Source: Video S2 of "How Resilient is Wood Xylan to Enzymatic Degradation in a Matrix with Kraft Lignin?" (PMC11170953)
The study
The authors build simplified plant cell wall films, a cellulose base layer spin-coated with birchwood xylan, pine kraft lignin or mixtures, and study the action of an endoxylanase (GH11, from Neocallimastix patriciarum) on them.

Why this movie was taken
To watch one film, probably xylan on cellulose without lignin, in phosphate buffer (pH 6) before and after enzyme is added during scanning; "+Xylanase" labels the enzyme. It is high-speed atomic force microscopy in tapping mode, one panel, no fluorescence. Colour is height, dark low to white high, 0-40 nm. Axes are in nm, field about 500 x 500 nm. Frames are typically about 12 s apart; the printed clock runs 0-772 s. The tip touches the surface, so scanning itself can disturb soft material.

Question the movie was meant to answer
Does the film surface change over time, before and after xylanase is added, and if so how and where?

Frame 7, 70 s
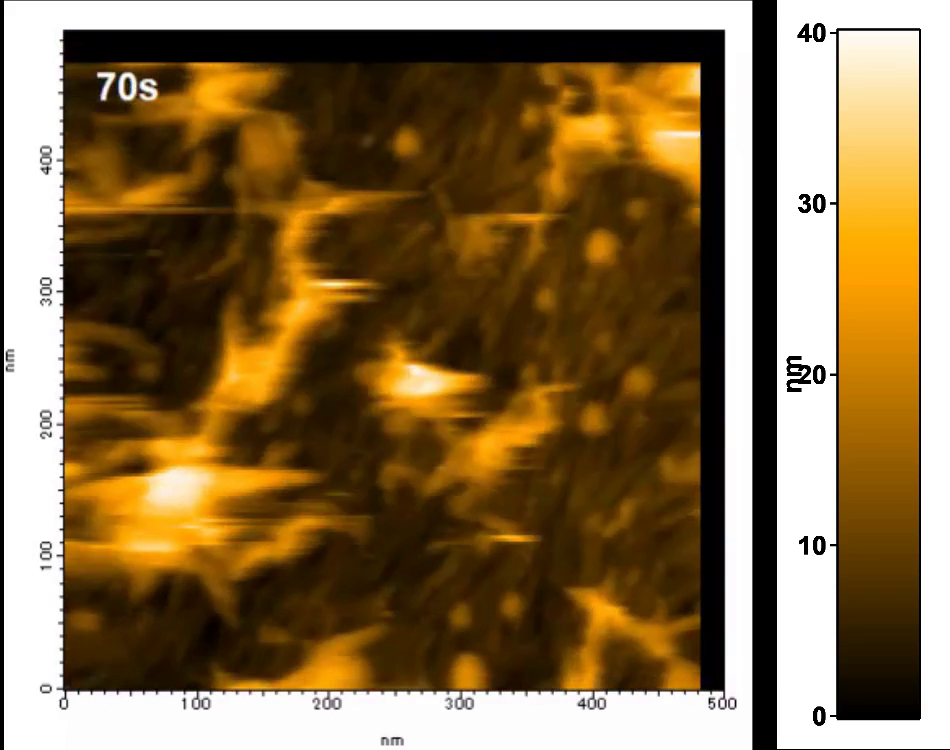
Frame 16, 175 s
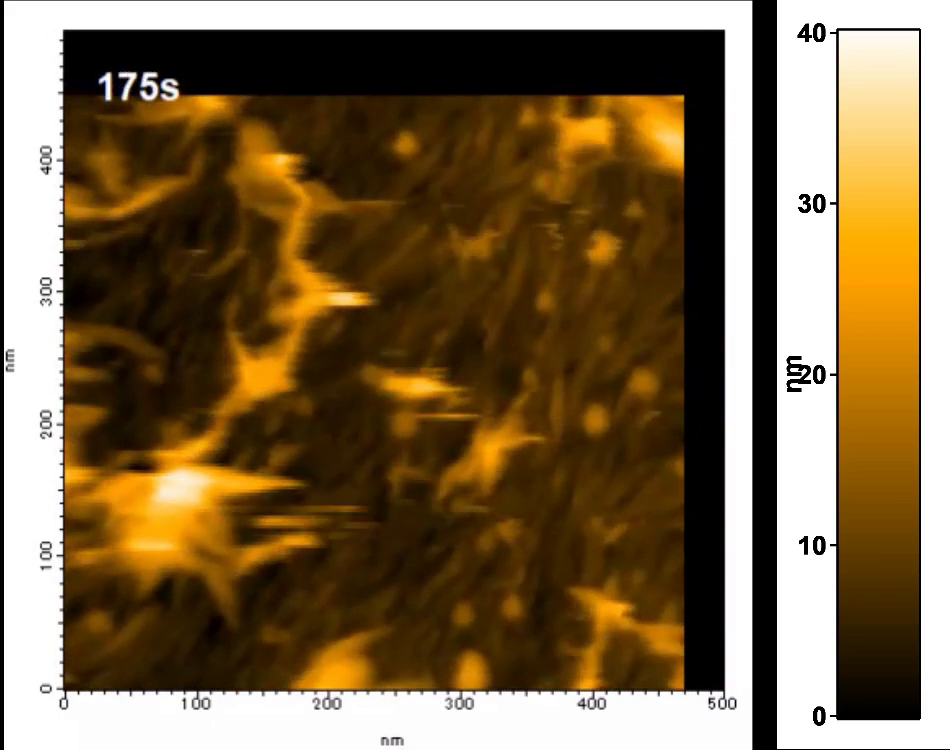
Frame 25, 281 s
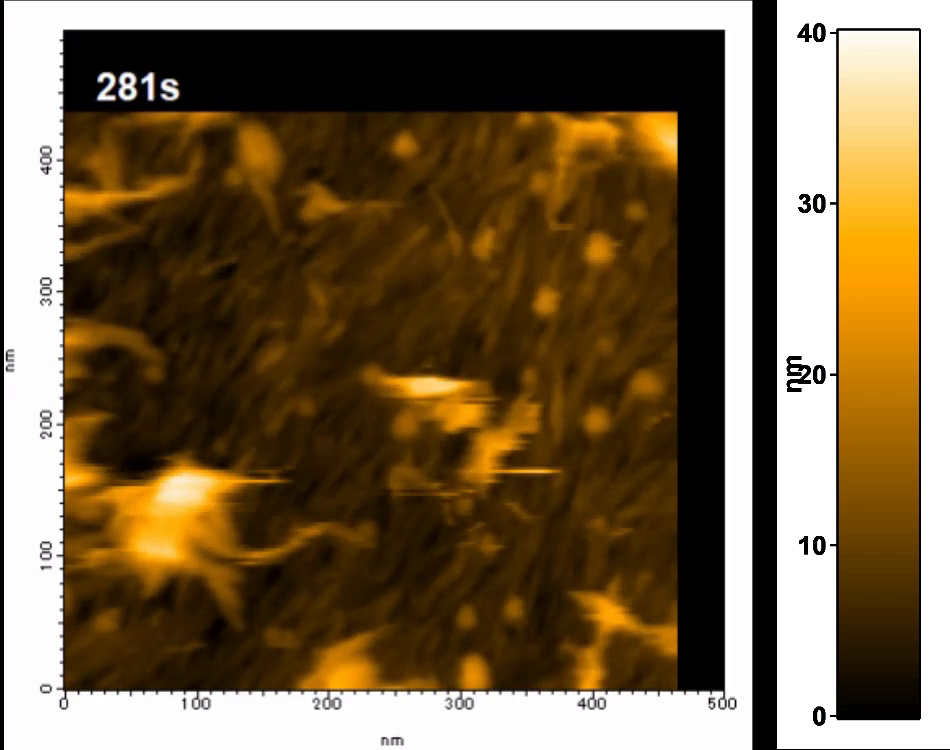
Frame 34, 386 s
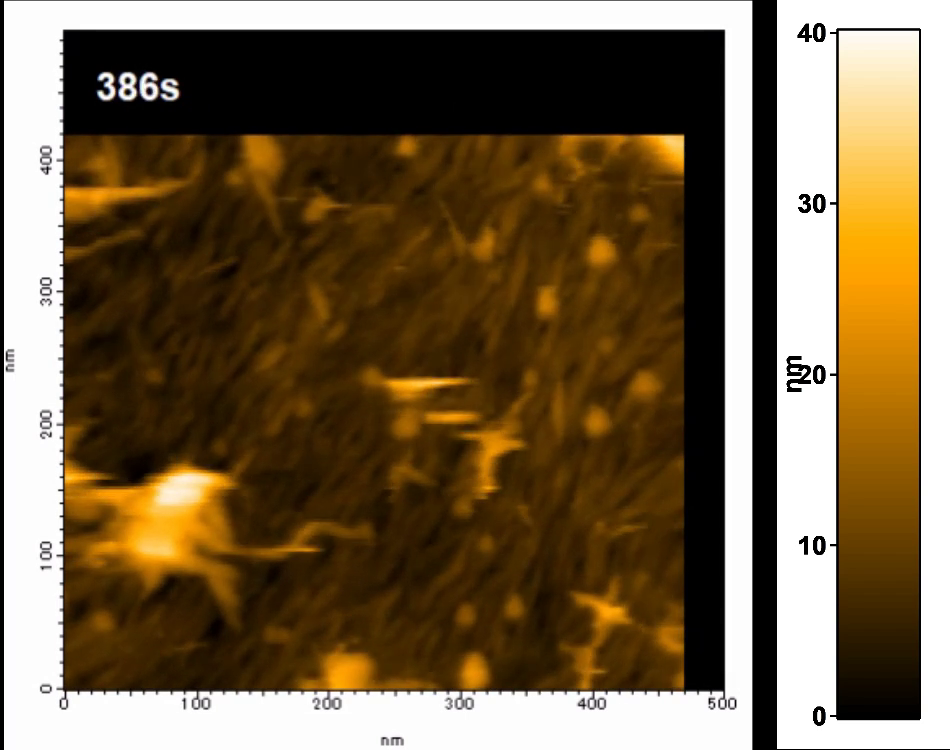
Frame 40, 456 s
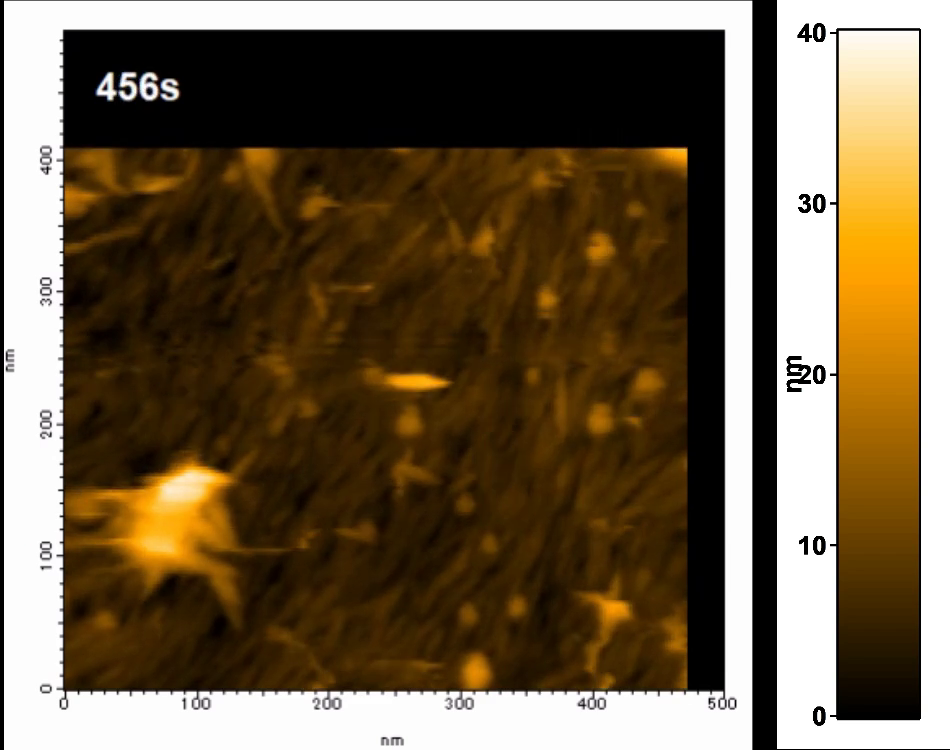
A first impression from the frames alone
The clump's mode of loss switches from edge retreat at constant height to lowering of its top. Seen: from about 70 to 456 s the clump lost nearly half its footprint but stayed near 40 nm, so it was trimmed from its fringe. After the label the pattern differed. By 597 s the second summit (about 30 nm, with a clear saddle at 550 s) had sunk. At 585-608 s the body looked smooth and plateau-like, then the main summit fell from about 33 to 11 nm by 620 s. Inference: tip drag should mainly peel poorly held edges, whereas internal cutting should soften a swollen network throughout, so that it sags before fragments leave. The change in mode may separate enzyme action from tip wear better than the amount lost. A counterexample weakens it: the smaller central clump also lowered before any enzyme label (129-175 s).

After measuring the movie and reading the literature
Xylan clump eroded from edges, then collapsed
In one movie, a xylan clump shrank from its edges at constant height in buffer; after xylanase one of its two peaks and its middle sank, but the tallest peak kept its height until an advancing edge removed it, so a clean switch from edge wear to lowering is not supported.

First, what could not be tested. There is no inactive-enzyme control, no stiffness or force record and no second pure-xylan enzyme movie, so cause cannot be shown. Everything below concerns one clump in one movie.

The film is swollen xylan on cellulose, imaged by a tip that can drag it. Before the label the first reader was right: from 70 to 456 s the clump lost 40% of its area while its main summit, second summit and saddle stayed near 32, 27 and 23 nm.

After the label, the two summits behaved differently. The second sank from 28 to 19 nm between 550 and 608 s, and the middle from 23.1 to 19.6 nm. The main summit did not sag: it was still 32.2 nm at 597 s and 30.3 nm at 608 s, and vanished as the upper edge moved from 163 to 141 nm. At 608 s that edge was a 26 nm cliff along the scan lines, but such straightness was found in only 1 of 6 frames. The middle also dropped to 11.8 nm at 620 s below the edge, so edge advance alone is not the whole story.

The loss budget is mixed. Lowering without clearing made up 63% and 37% of loss in two buffer intervals, 77% across the imaging gap, 72% at 562-597 s, then 36%, 40% and 6% during the collapse. That is an early excess of lowering followed by clearing, not a one-way switch.

Two facts weaken lowering as a sign of enzyme. In buffer, 4 of 4 other aggregates that lost over half their area also lost height. And imaging changed across the gap: areas of 3 of 5 reference particles fell by about a third, one lost nearly 3 nm and kept falling, and substrate texture weakened. Most reference heights changed by about 1 nm or less, so part of the sinking is probably real.

The three blend-film enzyme movies give 0 of 3 demonstrable switches. One lowers mainly after the label, one before and after, one is not measurable, and all are poor tests.

The authors already say that the tip disturbs xylan, that removal was unavoidable after xylanase, and that the videos cannot give kinetics. Their later paper describes stepwise breakdown of xylan assemblies and suggests enzyme weakening, with tip effects as the alternative.

Best reading, inferred: tip-assisted removal of enzyme-weakened xylan, about 65%. Internal loosening with uneven sagging remains possible. Raw heights, stiffness maps and heat-inactivated enzyme would decide.

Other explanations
1. Enzyme loosens the clump internally, so part of it sags before fragments leave (the finding's reading, narrowed): about 20%. For: second summit and middle sink after about 230 s of constancy; 72% lowering share at 562-597 s; core mean 21.7 to 20.2 nm with none cleared. Against: 1 of 2 summits did not sag; 4 of 4 shrinking aggregates lowered in buffer; the second summit's flank retreats and shows single-line streaks at 597 s; buffer also lowered the core (23.5 to 21.5 nm, 70-222 s, 2% cleared), though more slowly.

2. Changed tip, force or feedback after imaging was lost at 480-538 s: about 15% as the main cause, and a likely contributor to the 77% lowering across the gap. For: reference particle at (310,12) fell from 17.1 to 14.4 nm by 562 s and 12.5 by 608 s; areas of 3 of 5 reference particles fell by about a third between 456 and 562 s, and one continued from 201 to 134 nm2 by 608 s; substrate texture SD fell from 1.56 to 1.02, then 0.76. Against: heights of most other reference particles changed by about 1 nm or less, versus 9 nm at the second summit. The references may themselves carry xylan.

3. Aggregate size alone: not excluded and overlapping with the best explanation. In buffer, central clump about 33 to 16 nm, strand 33 to 10, right-centre 23 to 14, lower-right 22 to 17. The central clump also regained height (21 to 29 nm, 187-269 s), so small aggregates are moved as well as worn.

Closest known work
Nearest: PMC11898079 (opened). Same group, same GH11 xylanase, high-speed AFM of xylan assemblies. Same: assemblies shrink and break down stepwise; enzyme weakening is suggested, tip distortion is conceded as an alternative, volumes are computed. Differs: 5-6 nm assemblies on AP-mica that are stable without enzyme, and no edge-versus-height analysis in the passages read. Left as new here: only the description of uneven sinking in one roughly 32 nm clump.
PMC11170953 (source, opened): unavoidable removal after xylanase and tip distortion before it; no mode analysis in what was read.
PMC13010264 (opened, passages): cellulases peel laterally, cellulosome nicks; height and stiffness mapping on crystalline cellulose, with a no-enzyme force control. Different enzyme and substrate.
PMC4828794 (search listing only, not opened): peeling by an exoglucanase.

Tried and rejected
Volume-to-area scaling as one index: rejected because the step across the gap coincides with changes in reference particles. A pooled lowering share for 562-608 s (45%) was dropped as the headline because it hid 72% followed by 36%. Slow-scan direction could not be decided from the disturbed frames. Frame 48 is streaked and shifted by about 12 nm, so its area was not used. The top measure in other3 was contaminated by the label; other4 and other5 are rough. The bottom clump near x=215 vanished from view between about 374 and 456 s, but the image crop may contribute, so it was not used as a control.

